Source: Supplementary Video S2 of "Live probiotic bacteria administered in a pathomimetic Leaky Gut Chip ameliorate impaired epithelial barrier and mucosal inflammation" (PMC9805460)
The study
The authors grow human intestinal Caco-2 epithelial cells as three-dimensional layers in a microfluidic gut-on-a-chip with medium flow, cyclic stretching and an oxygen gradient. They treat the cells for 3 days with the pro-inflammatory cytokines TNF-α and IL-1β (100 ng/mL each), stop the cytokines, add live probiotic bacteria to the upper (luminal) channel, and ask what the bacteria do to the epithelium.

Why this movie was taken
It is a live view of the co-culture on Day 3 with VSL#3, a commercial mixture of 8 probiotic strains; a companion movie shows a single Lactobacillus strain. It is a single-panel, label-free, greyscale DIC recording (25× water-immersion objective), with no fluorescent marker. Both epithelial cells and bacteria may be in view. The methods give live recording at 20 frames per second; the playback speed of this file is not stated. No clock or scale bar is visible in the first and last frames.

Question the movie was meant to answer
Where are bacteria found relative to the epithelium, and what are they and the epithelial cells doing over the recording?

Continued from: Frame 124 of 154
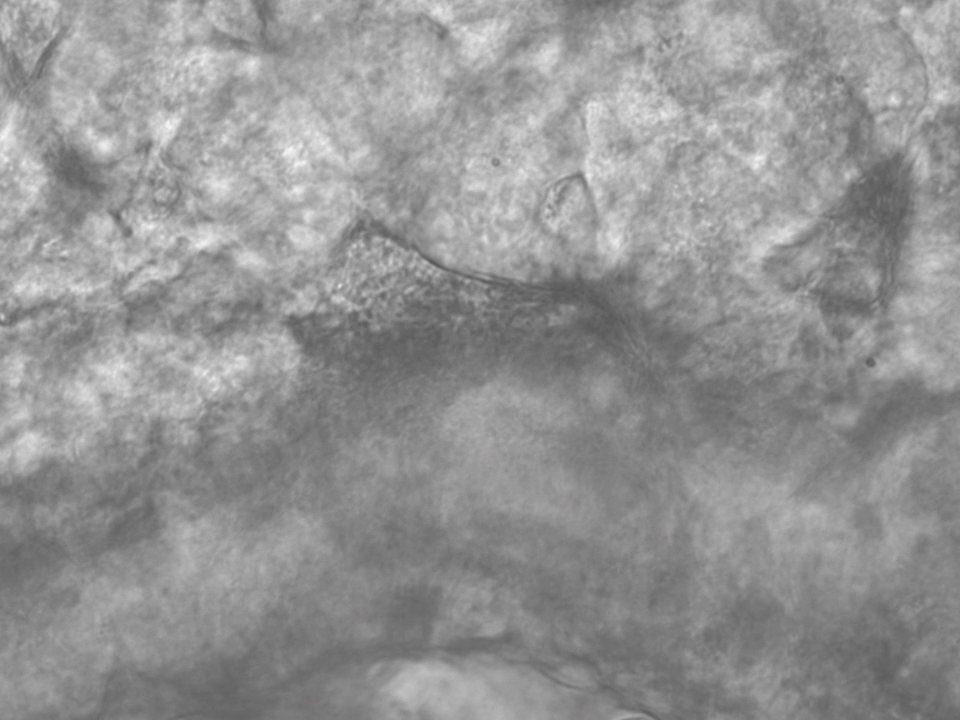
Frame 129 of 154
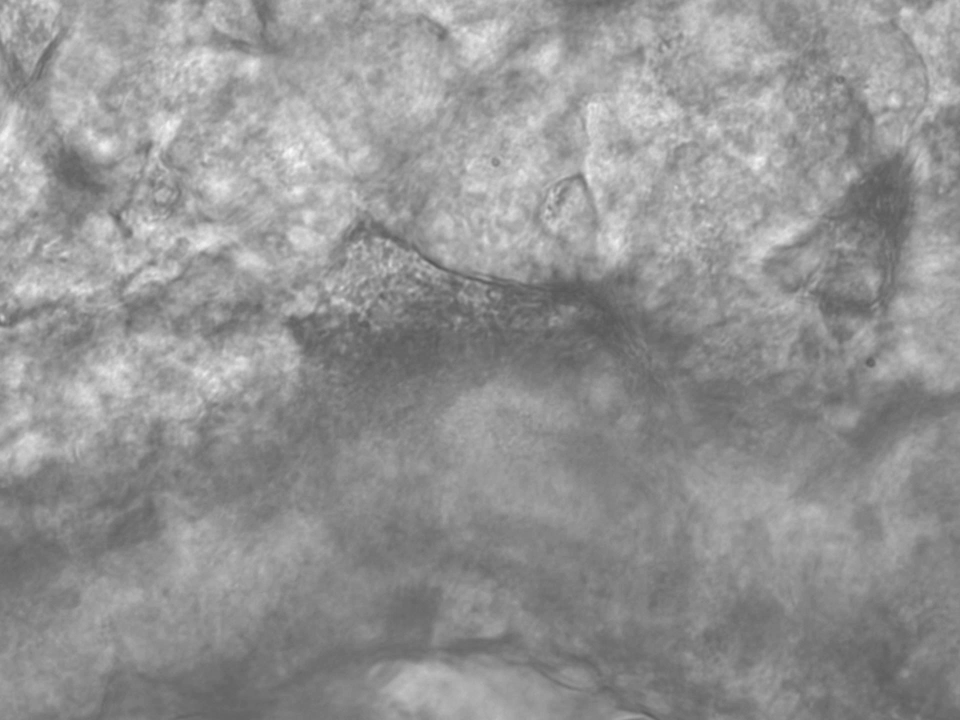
The bacteria-like crowd kept jostling over about 0.25 s, if playback is real time. Dots and short streaks in the broad part of the crevice regroup from frame to frame without a shared direction, a darting cell or any outflow, while the coarser granular texture of the adjoining epithelial cells keeps its pattern (similarity 0.87 against 0.98). Camera noise should disturb both, so this contrast favours real movement over flicker. It fits small bodies free to move in fluid beside cytoplasm that is probably held by cytoskeleton and crowding, although the blurred epithelium would hide very fine motion.

On the outer margin, the bright point peaks, then fades and shifts by about a third of a grain's width, while its neighbour brightens. A small shift like this fits a bacterium rocking on a tether or caged by its neighbours; it is less expected of a granule fixed inside an epithelial cell, but too small to settle the matter. The mound's edge and the pocket hold still, so no epithelial response is visible.

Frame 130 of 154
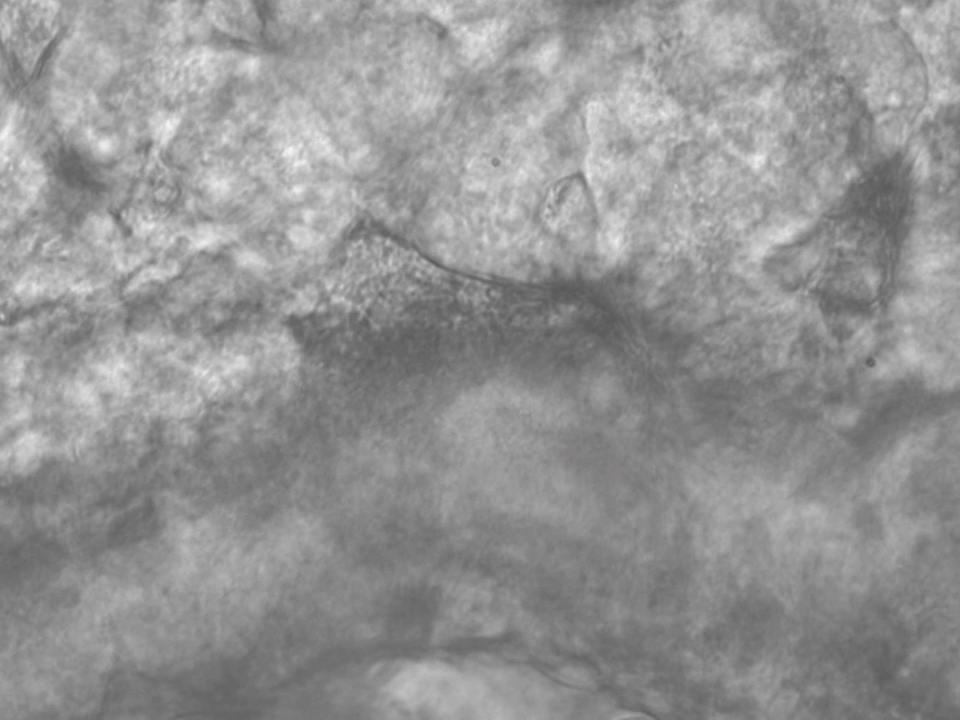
The system did not visibly change state over this single-frame step, about 0.05 s if playback is real time. The epithelial cells beside the crevice keep their creases, the small ring-shaped body and the dark cleft between cells in place, with no contraction, blebbing or shedding. The whole field, crowd and epithelium together, softens briefly at this frame, which is a focus or video-encoding fluctuation and not coordinated movement of cytoplasm.

At the neighbouring margin, the bacteria-like grains stay within the same boundary and show only small local differences. Brownian motion would shift a micrometre-sized cell only a fraction of its length in this time, so one step cannot separate jostling from flicker. The case for moving bacteria still rests on their repeated rearrangement over longer intervals, when the epithelium beside them keeps its texture.

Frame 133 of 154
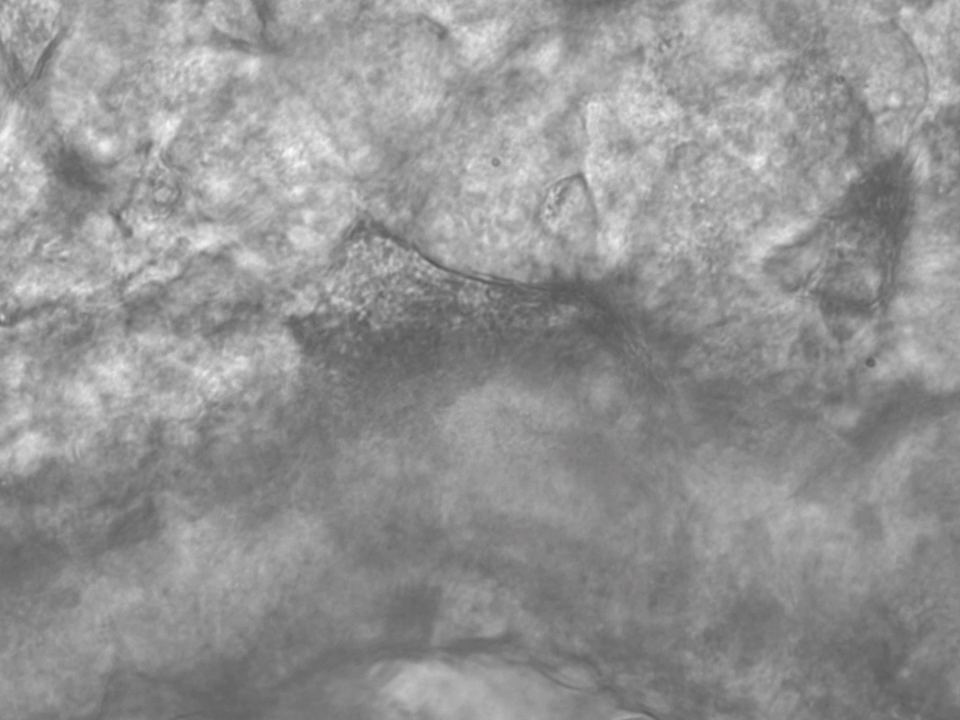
The bacteria-like crowd kept jostling over about 0.15 s, if playback is real time. Dots and short streaks in the broad part of the crevice join and separate locally, with no shared direction or outflow. The adjoining epithelial cells keep their coarse granules and ring-shaped body in place, although their finest texture sharpens again across the field. The crowd still changes more than the epithelium (similarity 0.93 against 0.99), so small bodies are probably moving in the crevice by Brownian motion, but the time is too short to exclude a contribution from the change in sharpness.

The jagged outer margin and the mound's edge hold position, so the crowd neither pushes into the neighbouring cells nor is visibly squeezed by them. Whether the fringe is attached, and whether the bacteria are alive, remains unresolved.

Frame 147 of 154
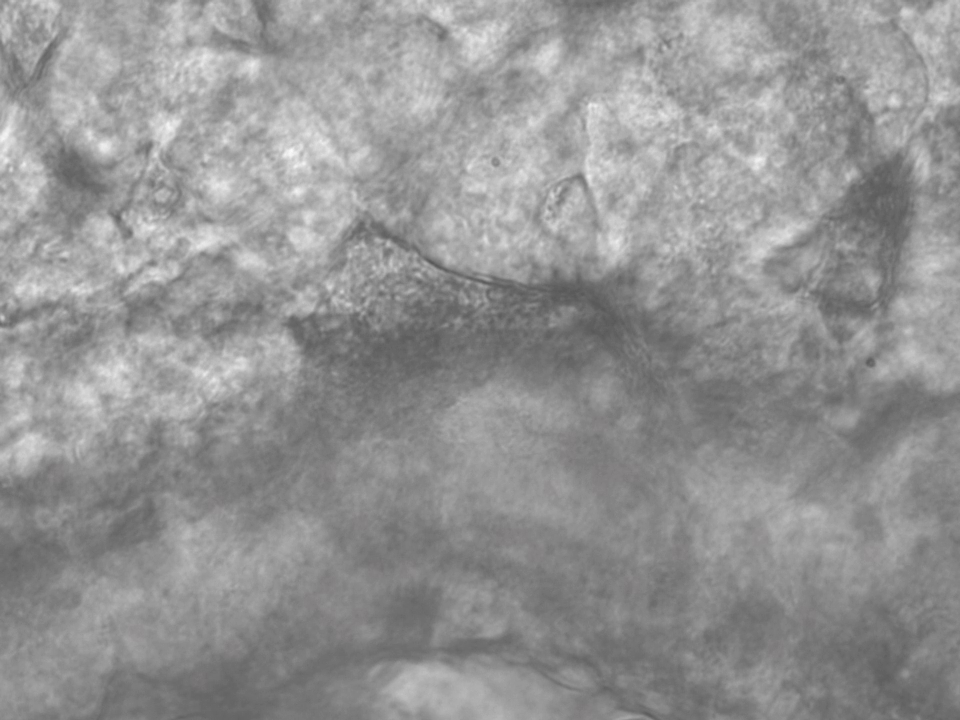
The bacteria-like crowd is still jostling in its crevice without spreading or leaving. Over about 0.7 s, if playback is real time, its dots and short curved streaks change part of their arrangement, while the ring-shaped body and coarse granules in the adjoining epithelial cells keep theirs (similarity 0.85 against 0.99). Flicker would not spare the epithelium so completely, so this longer interval favours real movement, probably Brownian motion of non-motile bacteria slowed by crowding. The outer margin changes less than the interior, as a held fringe would, though fixed epithelial granules there would do the same.

The epithelium's folds and the mound's edge have now held still for about 7 s of real-time playback. Gut chips are often stretched at about 0.15 Hz, one cycle in roughly 7 s (PMC5287454), so stretching was probably paused for imaging. Flow may have been paused too, which weakens my early suggestion that lack of drift shows sheltering by the fold. Whether anything but slow diffusion keeps the crowd in place, and whether cells are attached or alive, remains unresolved.

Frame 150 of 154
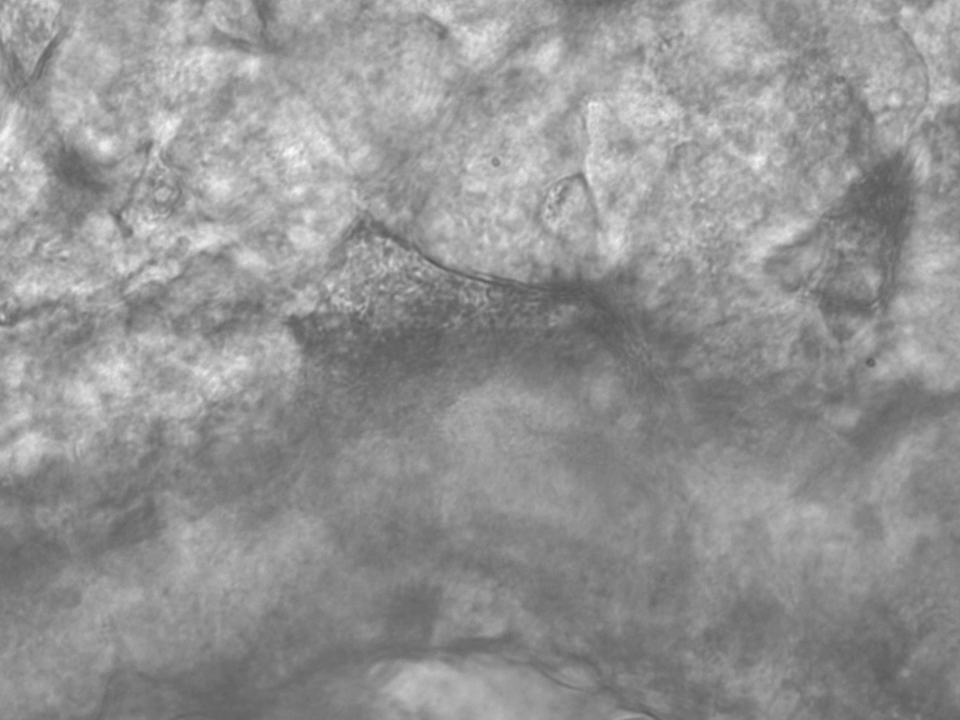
The bacteria-like crowd did not visibly change state over about 0.15 s, if playback is real time. Its dots and short streaks still shift locally near the crevice's outer corner, without a common direction, a darting cell or any escape into the adjoining epithelium. This is the small step expected of crowded, non-motile bacteria jostled by Brownian motion, and flicker could account for part of it.

The epithelial cells beside the crowd keep their creases, coarse granules and ring-shaped body in place; that body could be a vacuole or the remnant of a dying cell, but it neither swells nor is shed here. Their surface texture softens and sharpens slightly over a wide area, most likely through focus or encoding, so it is no sign of cytoplasmic movement. The steady boundary is what so short a time would give with or without confinement, and it adds nothing on attachment, viability or junction repair.

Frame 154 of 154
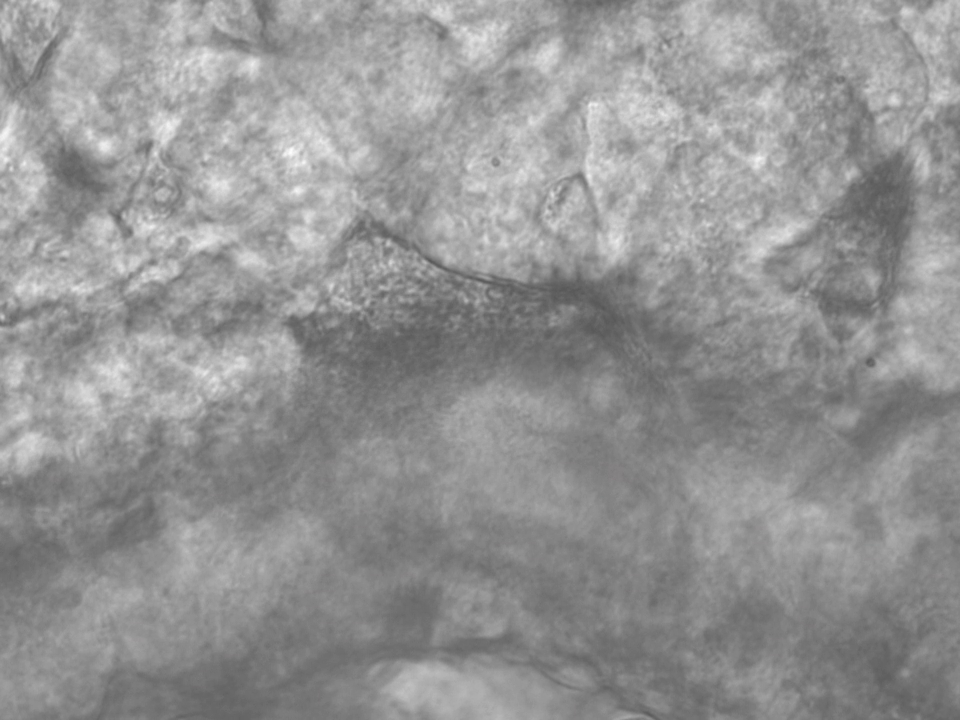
The bacteria-like crowd ends the recording jostling in the crevice against the mound's edge, as it began. Over about 0.2 s, if playback is real time, dots and short curved streaks in the broad part regroup locally with no common direction or darting cell, as expected of non-motile bacteria under Brownian motion. The adjoining epithelial cells keep their creases and ring-shaped body in place.

Across the whole recording, about 7.7 s, roughly half of the crowd's fine pattern has been replaced (similarity 0.53, against about 0.88 in the epithelium), and less at the outer margin. A free micrometre-sized cell would diffuse only a few micrometres in that time, so a crowd probably tens of micrometres wide would keep its outline even without walls or matrix. The part of the pattern that persists suggests crowding or held cells, unless it is fixed tissue seen through them.

The movie therefore places probable bacteria close against a mechanically quiet epithelium, many of them moving, with no visible swimming or invasion. Whether some adhere, whether they are alive, and whether they help junctions recover from the cytokines would need viability stains, longer recording and barrier measurements.

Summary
Caco-2 cells in the gut-on-a-chip form a thick, folded epithelium, and probable VSL#3 bacteria occupy a crevice against one mound's edge. TNF-α and IL-1β are known to loosen Caco-2 junctions, with NF-κB and myosin light-chain kinase involved (PMC5245816); bacteria this close could deliver acids and secreted factors by diffusion, but the movie reports no such exchange.

The system stays in one steady state for 154 frames, about 7.7 s if playback is real time. Densely packed dots and short streaks rearrange without common direction, net spread or darting cells; any net drift is below about a tenth of a grain's width per second. The rearrangement is partial: about half of the crowd's fine pattern is replaced by the end, against little in the epithelium. In the companion movie of Lactobacillus rods, nearly all of it is replaced in 4-6 s, so the VSL#3 crowd is probably more crowded or held, unless fixed tissue shows through it. Brownian motion of non-motile bacteria probably suffices. Small swings between dots and streaks partly follow focus or encoding; the mound's edge is double throughout.

The epithelial creases, pocket and ring-shaped body hold position, without visible contraction, retreat or shedding. Growth and junction repair are too slow to see here.

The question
The movie answers the question partly. Probable bacteria are packed in a crevice directly beside the epithelium (frames 1, 73, 114, 130 and 154), and the same restlessness continues into the shaded, out-of-focus zone below, over about twice the area of the sharp patch, so they probably fill more depth of the fold than one plane shows. A few moving grains also lie in a small gap near the ring-shaped body; no comparable crowd is clear elsewhere, although much of the tissue is out of focus. Frames 1-19 and 133-147 best show rearrangement while the epithelium holds still. The crowd jostles without visible swimming, outflow or advance into the tissue, though a faint swimmer could be missed. The authors' caption calls these VSL#3 cells colonising the apical surface; contact is likely here, but attachment is not shown. The epithelium is mechanically quiet for these seconds. One focal plane without labels cannot establish bacterial identity, viability, exact position above or below the cell surface, or junction recovery.

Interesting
1. The bacteria-like crowd still moves on Day 3 of co-culture, but its outer margin changes much less than its interior. This could be a held fringe around looser cells, or fixed epithelial granules at the margin. I am confident of the movement, less so of its cause. Particle tracking with a known scale, heat-killed bacteria and restored flow would separate Brownian motion, activity and attachment.

2. The crowd seems to favour a crevice. In other gut chips, bacteria also colonise the spaces between villi (PMC6190004). Folds could shelter bacteria from flow or trap mucus, but one field may be unrepresentative. Confidence is low. Fluorescent bacteria mapped by confocal microscopy across folded and flat epithelia, with mucin staining, would test this.

3. Two things stay put while the crowd reshuffles: dark grains along one wall of a small pocket in the neighbouring mound, and a rounded, dark-rimmed body in the crowd's tail, clearer from about frame 105. They could be attached bacteria, debris, a vacuole or a cell fragment. I am confident that they stay, not of what they are. Membrane and bacterial labels, strain-specific probes and antibiotic-protection assays would help distinguish these possibilities.

